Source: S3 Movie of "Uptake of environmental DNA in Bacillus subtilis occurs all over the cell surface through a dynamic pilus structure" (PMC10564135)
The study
The authors label ComGC, the major pilin protein of the B. subtilis DNA uptake (competence) machinery, in live cells grown to competence, and use fluorescence microscopy and single-molecule tracking to study where it is and how it behaves.

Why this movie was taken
It is part of the tests of how the labelled structures behave over time. The cells express ComGC with a cysteine substitution (ComGC-CYS) from an ectopic chromosomal site (amyE, IPTG-inducible). They were stained with the dye Alexa Fluor 488 C5-maleimide (green), which binds accessible cysteines; some non-specific staining is possible. Single panel, GFP channel, live cells on an agarose pad. One frame every 20 s; 14 frames, so about 4 min if none were omitted. No clock is printed. The white scale bar is unlabelled; it is probably 2 µm, as in the related figure. The inducer level and whether DNA was added are not stated for this movie.

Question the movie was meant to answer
Does the labelled ComGC signal at the cell surface change in length, shape, position or brightness over time, or does it stay the same?

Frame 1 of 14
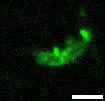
Competent *B. subtilis* takes up DNA through a type IV-like pilus machine. From other work, the peptidase ComC processes the major pilin ComGC, and the ATPase ComGA and membrane protein ComGB drive its assembly with minor pilins. The resulting fibre is thought to cross the thick wall and bring DNA to the receptor ComEA and the channel ComEC. In *Vibrio cholerae* and pneumococcus, competence pili extend and retract within seconds to minutes. *B. subtilis* has no known dedicated retraction ATPase, so whether its fibre moves this way is what the time series tests. The maleimide dye marks ComGC-CYS whose cysteine it can reach.

At the start, what are probably two cells joined end to end, meeting at a bright, angled boundary that may be a septum, carry weak signal all over. This could be dispersed membrane ComGC or non-specific staining. Two concentrated assemblies stand out. One projects from the flank of one cell near the junction, roughly 0.5 µm long if the bar is 2 µm, as expected for a short pilus or pilin bundle. The other sits near the far end of the neighbouring cell, possibly polar. Both are near the resolution limit, so fibre number and true width cannot be read, and one frame cannot show whether they are dynamic.

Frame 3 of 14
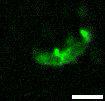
Both ComGC assemblies persist through these 40 s, so neither shows the full retraction or loss that a fast-cycling pilus might undergo. The flank structure keeps its anchoring site and orientation in all three frames. Its tip sits about 0.06 µm closer to the cell than at the start, and the signal in its projecting half has fallen by about a quarter. A step this small is near the blur and compression limit, so it is only a hint of shortening, and a slight tilt or focus change could produce it too. The assembly near the far end stays put, and its outer edge does not move, so drift of the cell is not the cause.

In *V. cholerae*, a pilus this short could retract within seconds. Sampling every 20 s could miss a brief cycle, but finding both structures in place each time favours largely stable assemblies so far. The base of the flank structure touches the bright, angled band at the putative septum, as it did at the start, and the band looks slightly brighter at 40 s. This could be ComGC in the membrane there, but the rise is within the flicker of the body signal, so redistribution is not established.

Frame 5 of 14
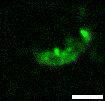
The projecting ComGC assembly is holding its length and anchorage, now 80 s into the series. Its base stays at the same point on the cell flank, and its tip sits no closer to the cell than at 40 s. The early hint of shortening has therefore not continued, although the tip has not clearly returned to its first position either, so a small real step remains possible. Pilins locked in a fibre or bundle with little net gain or loss would behave this way, although balanced exchange or a brief cycle between samples remains possible.

The dye signal is slowly fading across the cell: the body has lost about 15% since the start, and the region of the flank assembly a similar share. Bleaching or loss of loosely bound dye probably explains this shared decline better than pilus dynamics. The far-end assembly keeps its place and peak, but it is near the top of the display range, which can hide dimming. The angled band beside the flank structure is dimmer and more broken, yet it is still about one and a half times as bright as the rest of the body and lies in the same place. A septum between two joined cells therefore remains a reasonable reading, and nothing shows pilins leaving it.

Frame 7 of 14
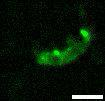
The projecting ComGC assembly now looks shorter and rounder, the first change in it that stands out. At 100 s it was still elongated, but by 120 s its tip sits about 0.07 µm nearer the cell, or about 0.15 µm nearer than at the start, while it stays attached at the same part of the flank. The total signal of the assembly has not dropped in this step. The projecting half lost signal while the base half became slightly brighter, and the spot became wider along the flank. A fibre or bundle that tilts or folds down against the wall would change this way. Pilins leaving the fibre and gathering at its base would too, possibly by slow reversal without a dedicated motor.

The step is close to the blur limit, and both bright assemblies are near the display ceiling, which can hide moderate gains or losses, so retraction is not established. My reading of a fixed length is now less secure. The far-end assembly keeps its place and outer edge, which argues against drift or a general loss of focus. It cannot exclude bleaching, because the body signal has by now faded by more than a fifth. The body beside the base shows no gain that would mark pilins spreading into the membrane.

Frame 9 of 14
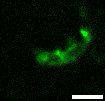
The projecting ComGC assembly is now losing signal as well as length. At 140 s it was still bright but low against the flank, with no less signal than at 120 s and its base merging with signal running into the cell. By 160 s only a smaller, dimmer spot remains at about the place where the original base met the cell. The flank region lost about a quarter of its signal in this one 20 s interval, while the cell body lost less than a tenth. A rigid fibre tilting toward the viewer should keep most of its fluorescence, so tilt alone no longer fits. Disassembly, detachment of part of a bundle, or tilt combined with local defocus could all give the drop, and its suddenness leaves detachment open.

The far-end assembly stays in place and dims much less, although its brightness near the display ceiling limits that comparison. The band beside the flank base is the same angled band seen from the start, somewhat clearer here as its surroundings fade. It gains little absolute signal over 120 s, so it is not good evidence for pilins returning to the membrane. A boundary between two joined cells explains its constant place more simply. If this is retraction, tens of seconds would be slow beside motor-driven *V. cholerae* pili.

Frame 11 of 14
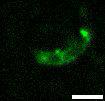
The flank ComGC assembly keeps dimming without getting shorter. Its peak falls by another quarter between 160 and 200 s, while its outer edge stays about where it was, and by 200 s it is a low spot about as bright as the brightest patch of cell body. No separate fragment appears nearby, and the dimming continues over several frames, so release of one whole fibre in a single step fits poorly. Gradual disassembly, or a bundle shedding filaments one by one, fits better. The tip has moved inward by only about 0.1 µm since 100 s, most of it by 160 s, so the apparent rate is 1 to 2 nm per second. Rare retraction in *V. cholerae* without its motor PilT is about 50 times slower than normal (PMC6821130), so slow shortening without a dedicated motor has a precedent.

Part of the dimming is shared. The cell body has faded smoothly by about a third since the start, as bleaching or gradual dye loss would produce, and the base half of the flank structure has faded about as much. Only the projecting half has lost clearly more, about two thirds. The far-end assembly persists, but its brightness near the display ceiling can hide loss. The angled band beside the base shows no gain, so the fate of the lost label is unknown.

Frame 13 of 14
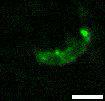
The flank assembly has stopped shrinking and has not regrown. A small residual ComGC focus stays at the anchoring site at 220 and 240 s, with the same brightness as at 200 s within the frame-to-frame flicker, while the body around it fades a little further. It could be a fibre stub held within the thick wall, or labelled pilins gathered at the assembly site; a diffraction-limited spot cannot separate these. A pilus in repeated extension and retraction might have re-extended by now, so the movie so far fits a single, slow loss. New growth from unlabelled pilins would, however, be invisible if little free dye remains.

The far-end assembly keeps its place but looks more compact, with a weaker tail along the cell. Its outer edge has not moved, so this probably reflects the general fading, which has now taken about 40% of the body signal. Bleaching or dye loss therefore accounts for much of the dimming in this movie. It would not explain why the projecting half of the flank structure lost about 70%, most of it within one minute. The patchy body signal shows no gain around the focus, so the fate of the lost pilins remains unknown.

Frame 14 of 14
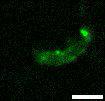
The flank ComGC assembly ends the series as a small, compact focus at its original anchoring site, with no regrowth at 260 s. It has now kept this reduced form for about a minute, so the loss, which fell mainly between 100 and 200 s, has stopped short of complete removal. A stub or pilins held at the assembly site remain equally possible.

The far-end assembly stays in place with a bright core and a weak tail. Its core looks constant, but it lies near the display ceiling, so it cannot show that the dye was stable. The cell body has lost more than 40% of its signal in a smooth decline, so bleaching or dye loss contributed strongly to the fading. The band beside the flank base has more than halved and is now hard to tell from the patchy body, so pilin return to the membrane stays unproven.

Within one cell pair, then, the projecting part of one assembly was lost while its base and the other assembly persisted. Slow, local disassembly without repeated cycling is a fair reading. A single event cannot exclude filament shedding, or folding or tilting followed by defocus, and cannot identify a motor or link the loss to DNA uptake.

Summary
In competent *B. subtilis*, ComGC pilins are processed by ComC and assembled with ComGA and probably ComGB, as other work shows (PMC8262900). The resulting fibre probably carries DNA through the wall toward ComEA and ComEC. Here, dye-accessible ComGC-CYS marks two assemblies on what are probably two joined cells: one projecting from a flank, perhaps 0.5 µm long including blur, and one probably polar. The flank assembly moved inward slightly in the first 40 s and then held to about 80–100 s. At 120 s it was shorter, rounder and wider along the flank without having lost total signal. It dimmed sharply between 140 and 160 s, and was a low spot by 200 s. A compact focus then remained to 260 s without regrowth.

The tip moved inward by only about 0.15–0.2 µm over the movie, and at 1–2 nm per second during the main change. Meanwhile the cell body faded smoothly by about 44%, as bleaching or dye loss would produce. The base half of the flank structure faded about as much as the body, but the projecting half lost about 80%. Slow disassembly at the base is my favoured guess. The polar assembly persisted, with a weaker tail. The body signal gained nothing beside the base, so the fate of the lost pilins is unknown.

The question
The movie answers partly. The labelled ComGC signal does change: the flank assembly lost length and brightness and became rounder, while staying at its original site. Compare frames 1 and 5 with frames 7, 9, 11 and 14; the tip shifts mainly between frames 6 and 9, and the brightness falls mainly between frames 8 and 11. The polar assembly kept its position and outer edge, so drift explains the change poorly. General fading explains a good part of the dimming, but not the inward shift at frame 7, nor the sudden drop at frame 9. The polar core cannot serve as a bleaching control, because it is near the display ceiling.

The cause is not settled. Retraction, filament shedding, breakage between frames, and folding or tilt with local defocus all remain possible near the resolution limit. One event, with no extension seen, does not show repeated dynamics or a link to DNA uptake.

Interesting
1. The two assemblies differed. The polar one could be a fixed or inactive complex, a larger bundle, or non-specific stain. The difference in shape change is fairly clear; the difference in brightness is less so, because of the display ceiling. Staining ComGC without the cysteine and tracking many flank and polar foci in unclipped images with a bleaching control would test this.

2. The flank assembly became rounder about 20–40 s before it lost much signal. It may have folded or tilted first, or pilins may have gathered at the base before being lost. I have low confidence from one event. Spontaneous disassembly into the membrane and a dual-function ComGA have both been proposed for *B. subtilis* (PMC8262900). Rare motor-free retraction in *V. cholerae* is about 50 times slower than normal (PMC6821130), so a slow loss needs no dedicated motor. Faster imaging with and without DNA, and depletion of ComGA after fibres form, would test triggering and motor dependence; z-stacks would exclude tilt.

3. A focus remained after the loss. It could be a stub in the wall or pilins held at a reusable assembly site. Its persistence is moderately certain, its identity a guess. Co-imaging with ComGA or ComGB, and adding a second maleimide dye later to reveal regrowth, would distinguish these.

